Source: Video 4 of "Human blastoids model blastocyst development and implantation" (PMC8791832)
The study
The authors aggregate naive human pluripotent stem cells in microwells with inhibitors of the Hippo, TGF-β and ERK pathways to make blastoids, stem-cell models of the human blastocyst: a hollow sphere of trophectoderm-like cells around a cavity, with one inner cell cluster. The region next to the cluster is called polar, the opposite side mural. They place blastoids on a flat, open layer of human endometrial cells grown from donor organoids.

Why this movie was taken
It belongs to the implantation assay. The endometrial layer was hormonally stimulated (in the paper: oestradiol, progesterone and cAMP, with XAV939). Two blastoids that had been deposited on such layers are shown side by side, one per panel, while liquid is pipetted near them. Images are greyscale transmitted light, with no fluorescent marker visible. The panels carry no labels. The stem-cell line, time since deposition, frame interval and scale are not given for this movie.

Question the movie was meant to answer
How does each blastoid sit on the endometrial layer, and how does it behave when the liquid around it is disturbed?

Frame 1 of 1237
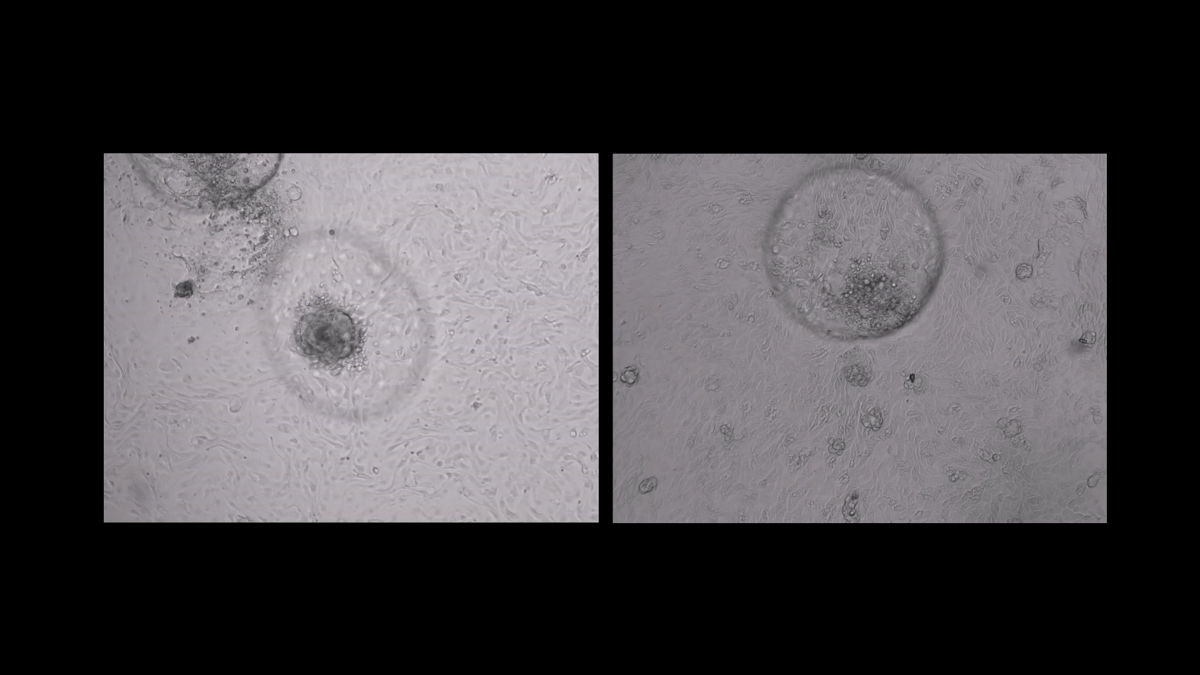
Each blastoid is a fluid-filled vesicle. Its trophectoderm-like cells form a sealed epithelium that, as in blastocysts, probably inflates the cavity by pumping ions inward so that water follows, while an inner cluster models the epiblast and its neighbours. Human blastocysts are thought to attach first through the polar trophectoderm, which is matured by signals from the inner cells. The endometrial side must also be receptive: oestradiol, progesterone and cAMP mimic the implantation window, and XAV939 dampens WNT signalling. Pipetting now tests whether cell adhesion can resist fluid drag.

Both blastoids are still expanded, so their epithelia appear to be holding fluid. In the left panel, the compact cluster lies well inside the outline and is sharp together with the endometrial cells, while the equator is blurred. The cluster therefore probably sits low, with its polar side against the layer. A neighbouring structure and scattered cells lie beside this blastoid. In the right panel, the cluster is looser and lies off-centre near the rim, suggesting that the polar region faces more sideways, although its height is uncertain. The endometrial cells form a nearly continuous sheet of elongated, flattened cells, with rounded cells or clumps on the right-hand one. Contact alone does not show adhesion, so attachment is unresolved in both.

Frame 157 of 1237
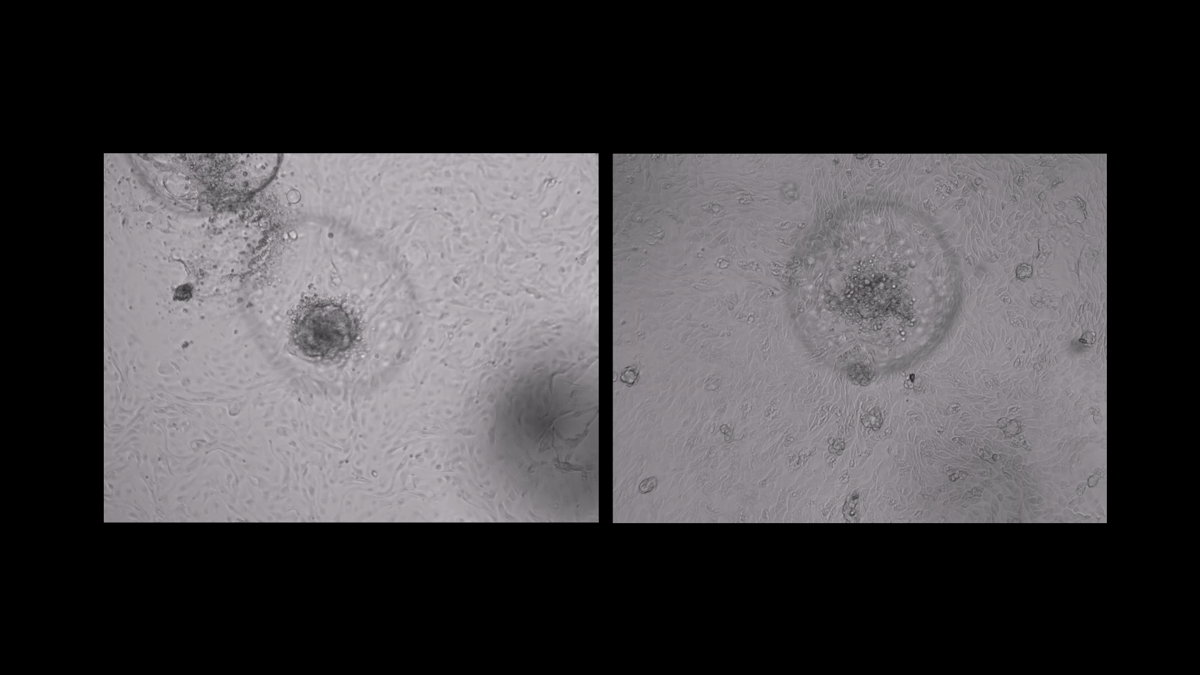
Both blastoids behave like vesicles rocked by fluid while their cluster-bearing side stays low. In the left one, the vesicle wall swings fast toward the debris side by over a third of its width, creeps back, and later swings in another direction, yet the cluster follows by only about a third relative to the endometrial cells. That fits a polar trophectoderm gripping the layer while the turgid, compliant cavity pivots around it, although a snag on the adjacent structure could also restrain it.

The right blastoid's body shifts slowly, by about a fifth of its width, until it stands over its cluster, which stays in place, then holds still. A cluster on top would have travelled farther than the body, so it probably lies on the underside, making the earlier sideways polar orientation a tilt. Tethering, weight or simple rolling could explain this; adhesion remains unproven.

The left endometrial sheet, intact until frame 19, shows gaps with retracted edges and bridging strands by frame 22, before the pipette's shadow enters that panel. No peeling is seen in between, and a break in the recording is likely, so what tore it is not shown; a strong jet helped by cell tension is a guess. Both vesicles remain expanded.

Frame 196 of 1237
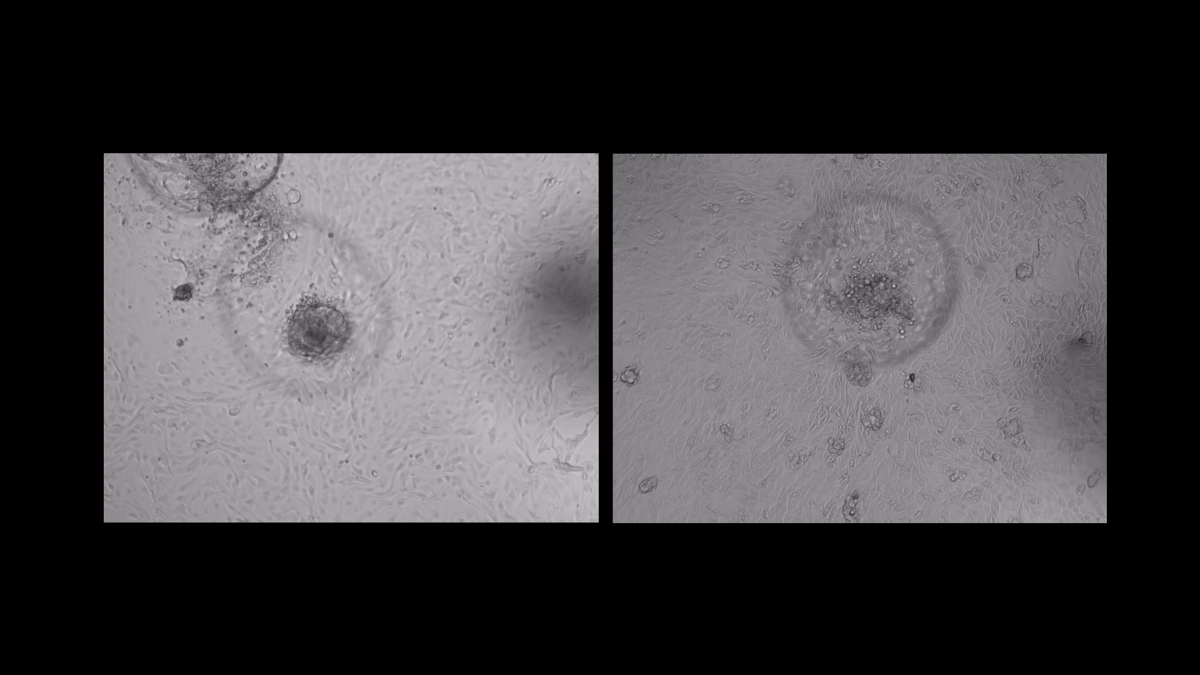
The left blastoid's trophectoderm-like wall and fluid-filled cavity behave as a compliant dome above a relatively fixed base. The vesicle swings quickly toward the neighbouring structure while its cluster shifts only slightly, then creeps part of the way back. Its wall sweeps over the debris beside it, so a tether there would have slackened and is a less likely explanation for the cluster's restraint. The partial return fits elastic recoil of a polar attachment, but reversed flow could also push it back, and a vesicle rolling on its underside would also leave a low cluster almost in place.

The right blastoid barely responds: its body leans slightly as the pipette comes nearer, while the cluster holds its place, adding weak support for a low contact.

The gap in the left endometrial sheet keeps its edges and strands, so the remaining cells are resisting further peeling. Both cavities remain inflated, with no sign that the epithelium has leaked.

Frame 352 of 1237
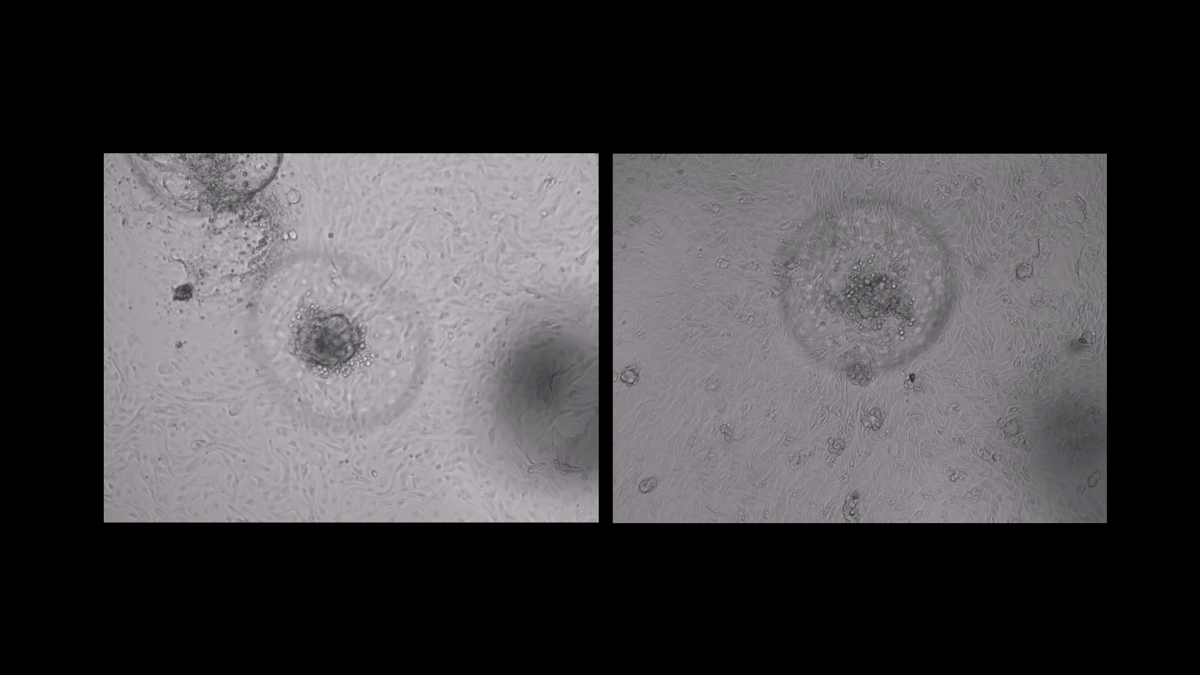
The left blastoid is now pivoting about its cluster-bearing side. Its cavity snaps away from the pipette three times, each time by nearly half its width, and returns more slowly, while the cluster follows by just over a quarter and stays over nearly the same endometrial cells. By the end the cavity sits almost centred above the cluster, clear of most of the debris. Rolling on the underside could mimic one swing, but repeated returns in several directions without net escape favour a polar trophectoderm anchor. Alternating flow could still contribute, and no adhesion molecules are visible.

The right blastoid responds more than in the previous interval. Its body leans away from the pipette side four times, along more than one axis, once swinging clear of a rounded clump at its rim, and comes back each time. Its cluster does not measurably move, and its granular cells keep their pattern against the sheet. A rolling vesicle should have tilted that patch, so a fixed polar contact becomes more likely here too, although weight may help to hold it. The clump stays with the endometrial sheet, so it is probably not the tether.

Both vesicles keep their size, so their epithelia remain sealed under this drag, and the torn endometrial edge does not visibly peel further.

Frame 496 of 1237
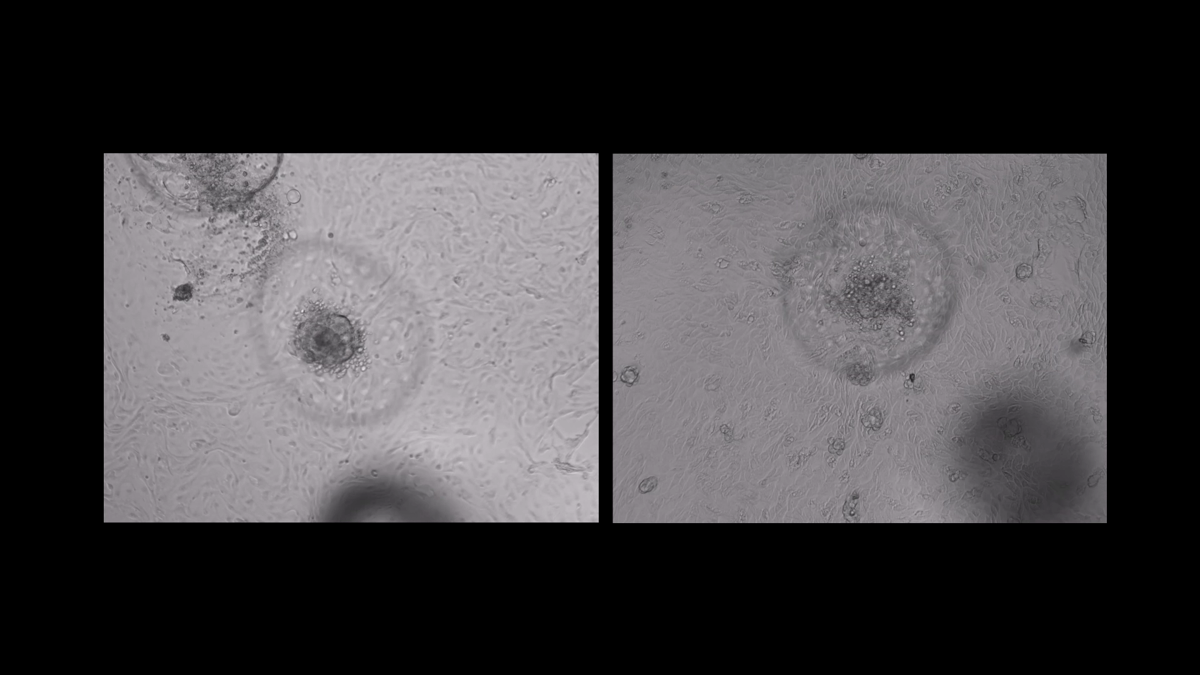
The left blastoid keeps pivoting over its cluster-bearing side without slipping. Its cavity first leans toward the pipette side, away from the neighbouring structure, then swings three times toward and partly over the debris, each time by about a third of its width, and returns after each. The cluster follows by about a third, then settles over almost the same endometrial cells as before. Rolling could explain each swing, but recovery of the same base position after reversals adds support for polar anchorage. A loose particle near the debris is thrown the same way with each swing and creeps back with each return, but ends well displaced. Flow therefore probably drives the swings and helps the returns, so elastic recoil is possible but not required, and the free particle travels where the vesicle's base does not. The first two returns occur as the pipette leaves view, and the third begins as it comes back.

The right blastoid leans away from the pipette side three times, once clearly and twice slightly, and recovers while its cluster and the rim clump hold position. Its low contact also persists.

Neither cavity visibly shrinks, and the torn endometrial edge and its bridging strands hold, so this pipetting produces no further visible peeling.

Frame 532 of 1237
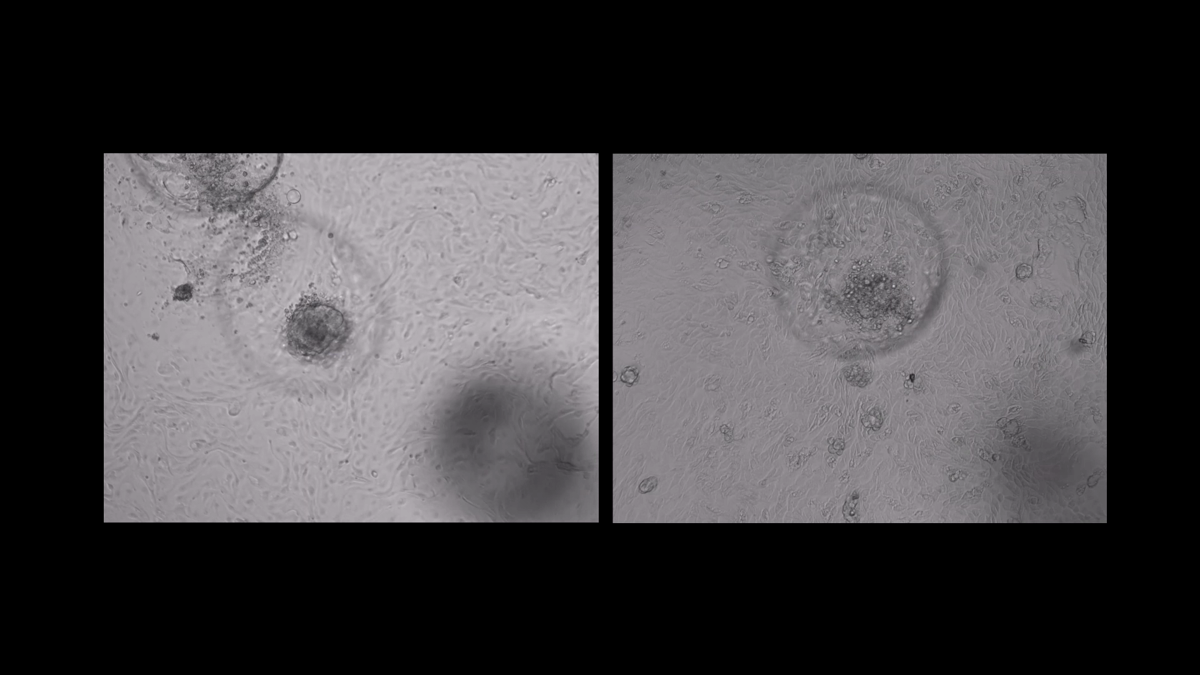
The left blastoid's cavity follows the flow while its base is held. It first leans toward the pipette, as suction would cause, holds there, then swings abruptly back over the debris beside the neighbouring structure. A loose particle near that debris drifts the same way each time, so alternating flow drives these swings, and the recoil suggested earlier is not needed here. The cluster follows by about a third of the swing. It stays near the same endometrial cells in both flow directions, favouring a polar trophectoderm held by a compliant attachment over a freely rolling vesicle. By the end the cavity is still displaced, with hardly any rebound.

The right blastoid stays still at first, then its body leans away from the pipette and uncovers the rim clump. Its cluster scarcely moves, so its base may be broader or stiffer, or simply feel weaker drag.

Both epithelia stay inflated, and the visible torn endometrial edge still holds.

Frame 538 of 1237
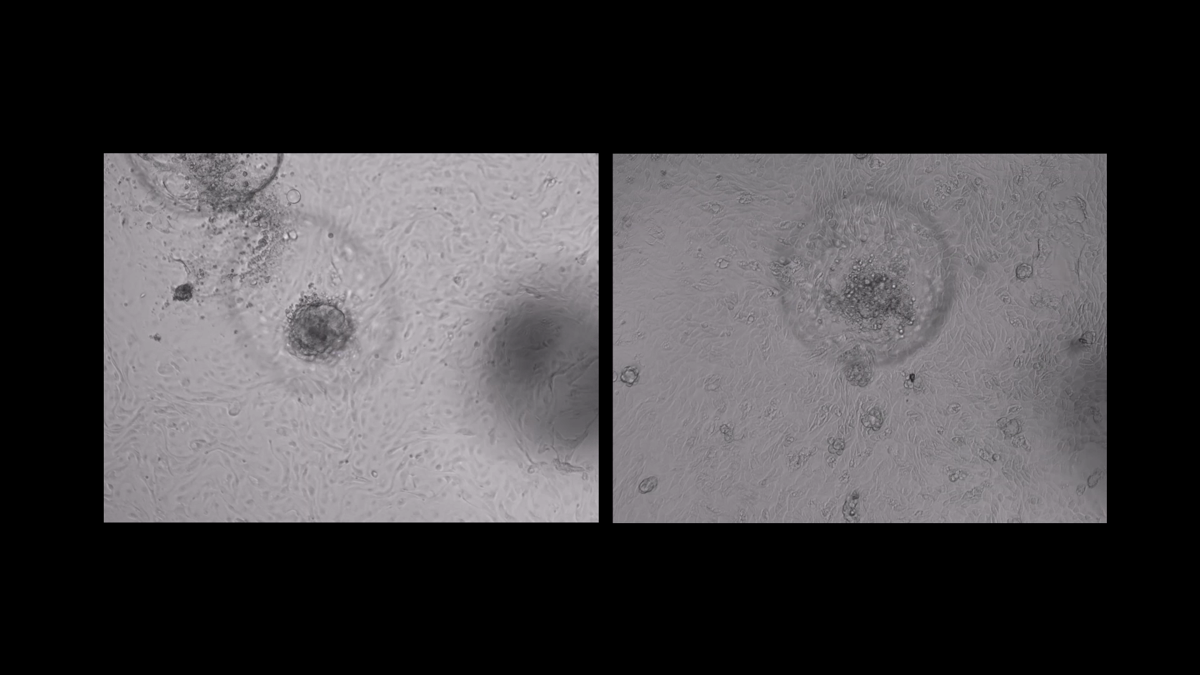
Both blastoids are now returning over bases that stay put. The left one's cavity, which had hardly rebounded after its last swing, drifts back gradually from the debris toward the pipette side, and its cluster follows by roughly a third. A fast displacement followed by a slower return is what a compliant polar attachment would give if it recoiled against fluid drag once the flow eased. However, the small particle near the debris creeps the same way, so weak reverse flow remains an equally good explanation.

The right blastoid's body swings back over the rim clump as the pipette leaves view, while its cluster barely moves. This repeats its earlier lean and recovery, making a persistent low contact more convincing, though its weight could also right it.

Neither trophectoderm-like epithelium shows leakage, as both vesicles keep their size. In the left panel, the endometrial gap keeps its edges and bridging strands even with the pipette overhead, so those cells still hold.

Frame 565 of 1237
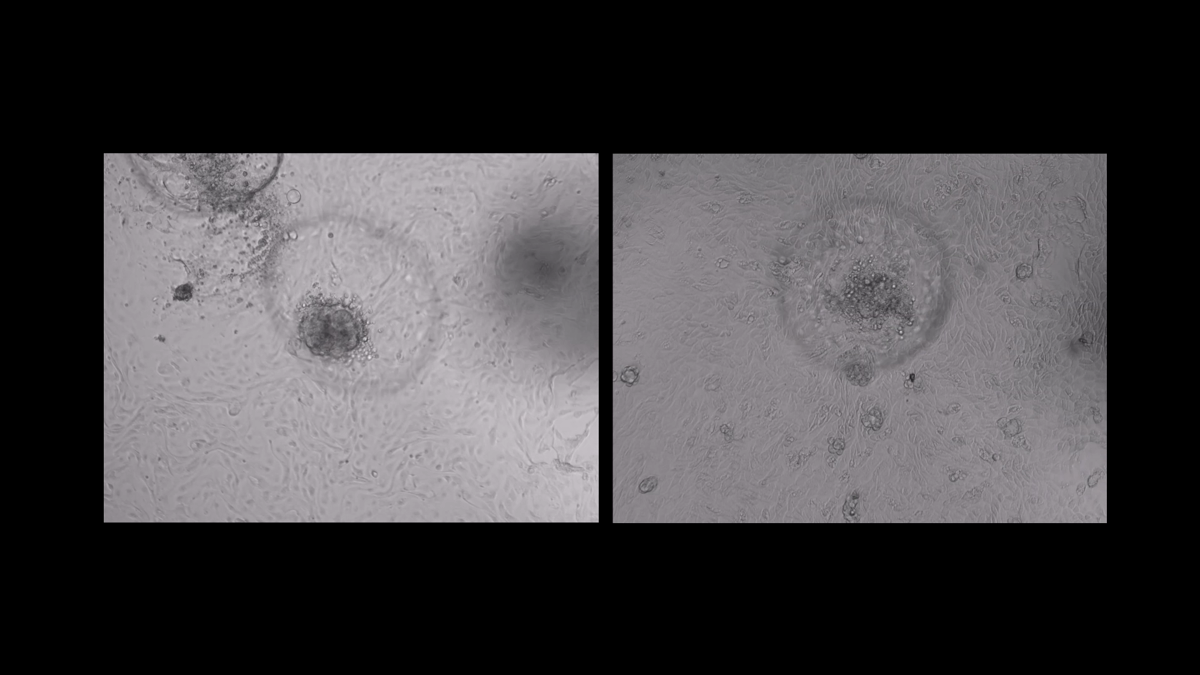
The left blastoid's cavity is being carried past its base, toward the pipette. The slow return of the last note continues, but instead of stopping above the cluster the cavity leans beyond it, while the cluster follows by about a third over nearly the same endometrial cells. The small loose particle still creeps the same way, so gentle suction flow probably drives this. Recoil alone would not be expected to overshoot in such slow motion, unless the resting posture is tilted. The vesicle wall now emerges on the cluster's far side, suggesting that the polar region tilts on a flexible contact rather than sliding.

The right blastoid first sits still, then leans quickly away from the pipette and largely recovers soon after, with its cluster almost unmoved. This repeats the low-contact behaviour, though it does not separate adhesion from weight.

Both epithelia stay inflated, and the endometrial gap keeps its edge and strands, so the sheet's remaining attachments hold.

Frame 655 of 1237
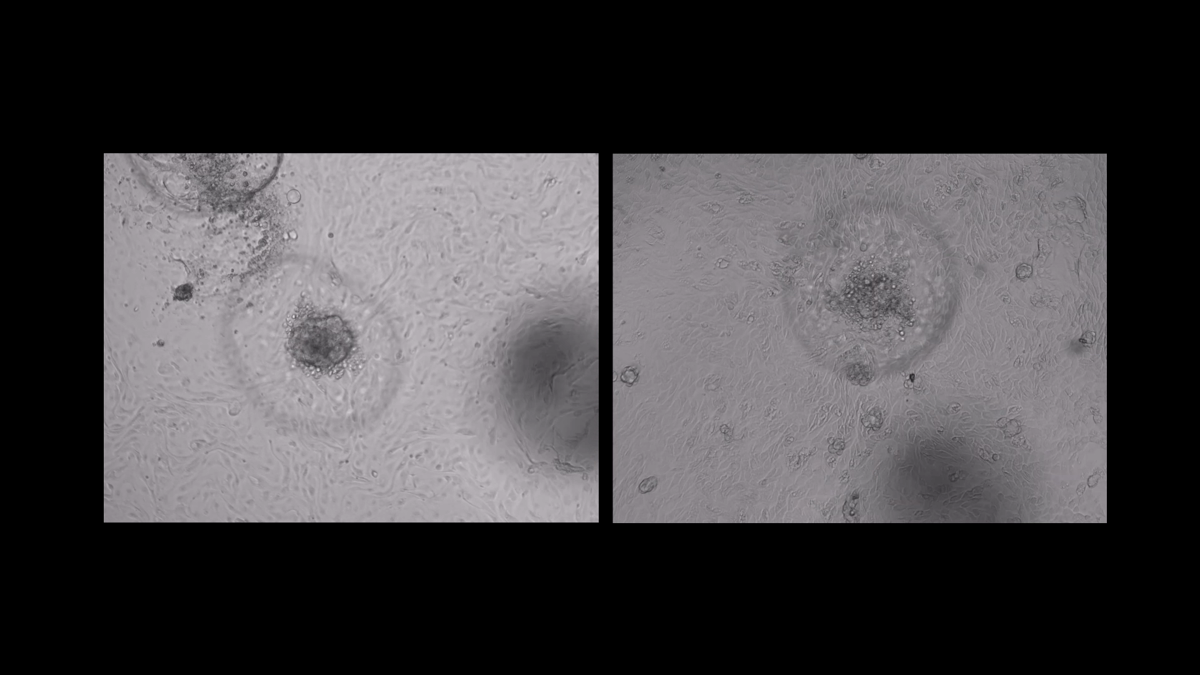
The left blastoid's base withstands two full reversals of flow, with its polar side probably acting as a hinge. The cavity swings fast away from the pipette, returns until it leans toward it, swings away again, then drifts back more slowly to sit almost over its cluster. Opposite leans with the pipette in nearly the same place fit alternating suction and expulsion, although recoil may help the last return. The cluster follows by about a quarter and stays over the same endometrial cells. This following need not mean a stretching contact: inner cells sitting just above a fixed pivot would move slightly as the whole vesicle tilts. Rolling could look similar in one swing, but would more likely accumulate net travel.

The right blastoid leans away from the pipette three times in quick succession, clearing the rim clump, and rights itself after each. Its cluster does not measurably move, which suits a fixed contact, with weight or return flow perhaps helping it upright.

Both cavities keep their size, and the left endometrial gap shows no further peeling.

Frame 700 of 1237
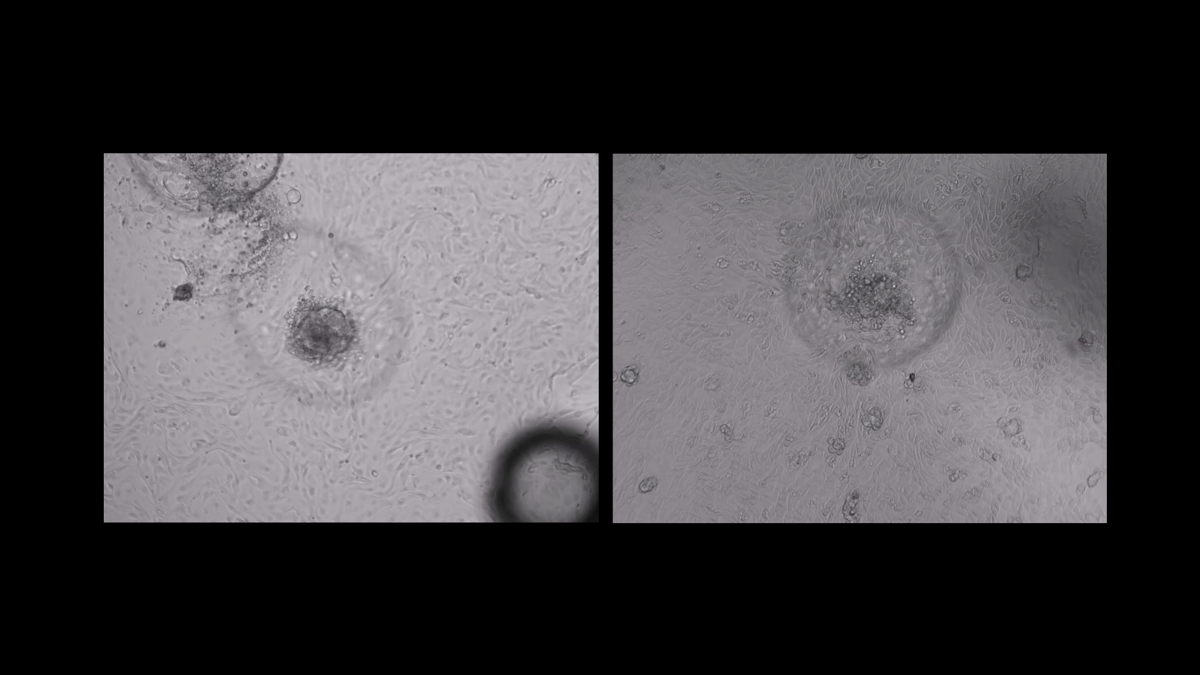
The left blastoid's polar side again holds through a full flow reversal. Its cavity drifts toward the pipette until it leans well past the cluster, snaps away beyond it, then returns more slowly, while the cluster follows by about a third and stays over nearly the same endometrial cells. The loose particle shifts slightly the same way each time, so suction and expulsion probably drive these swings. As the pipette then moves round, the cavity also tilts crosswise, so the base behaves like a pivot that allows tilting in several directions rather than a one-way hinge.

The right blastoid makes a large, fast lean that exposes the whole rim clump and brings the wall beside its cluster into sharper focus, as expected if that wall lies low. The body moves by about a fifth of its width, yet the cluster shows no measurable shift, and its cells stay in register with the sheet. That favours a fixed base over rolling. Recovery is quick, then slows short of the original posture; adhesion, weight or return flow could right it.

Both epithelia stay inflated. The left endometrial edge, partly uncovered as the pipette moves, keeps its strands.

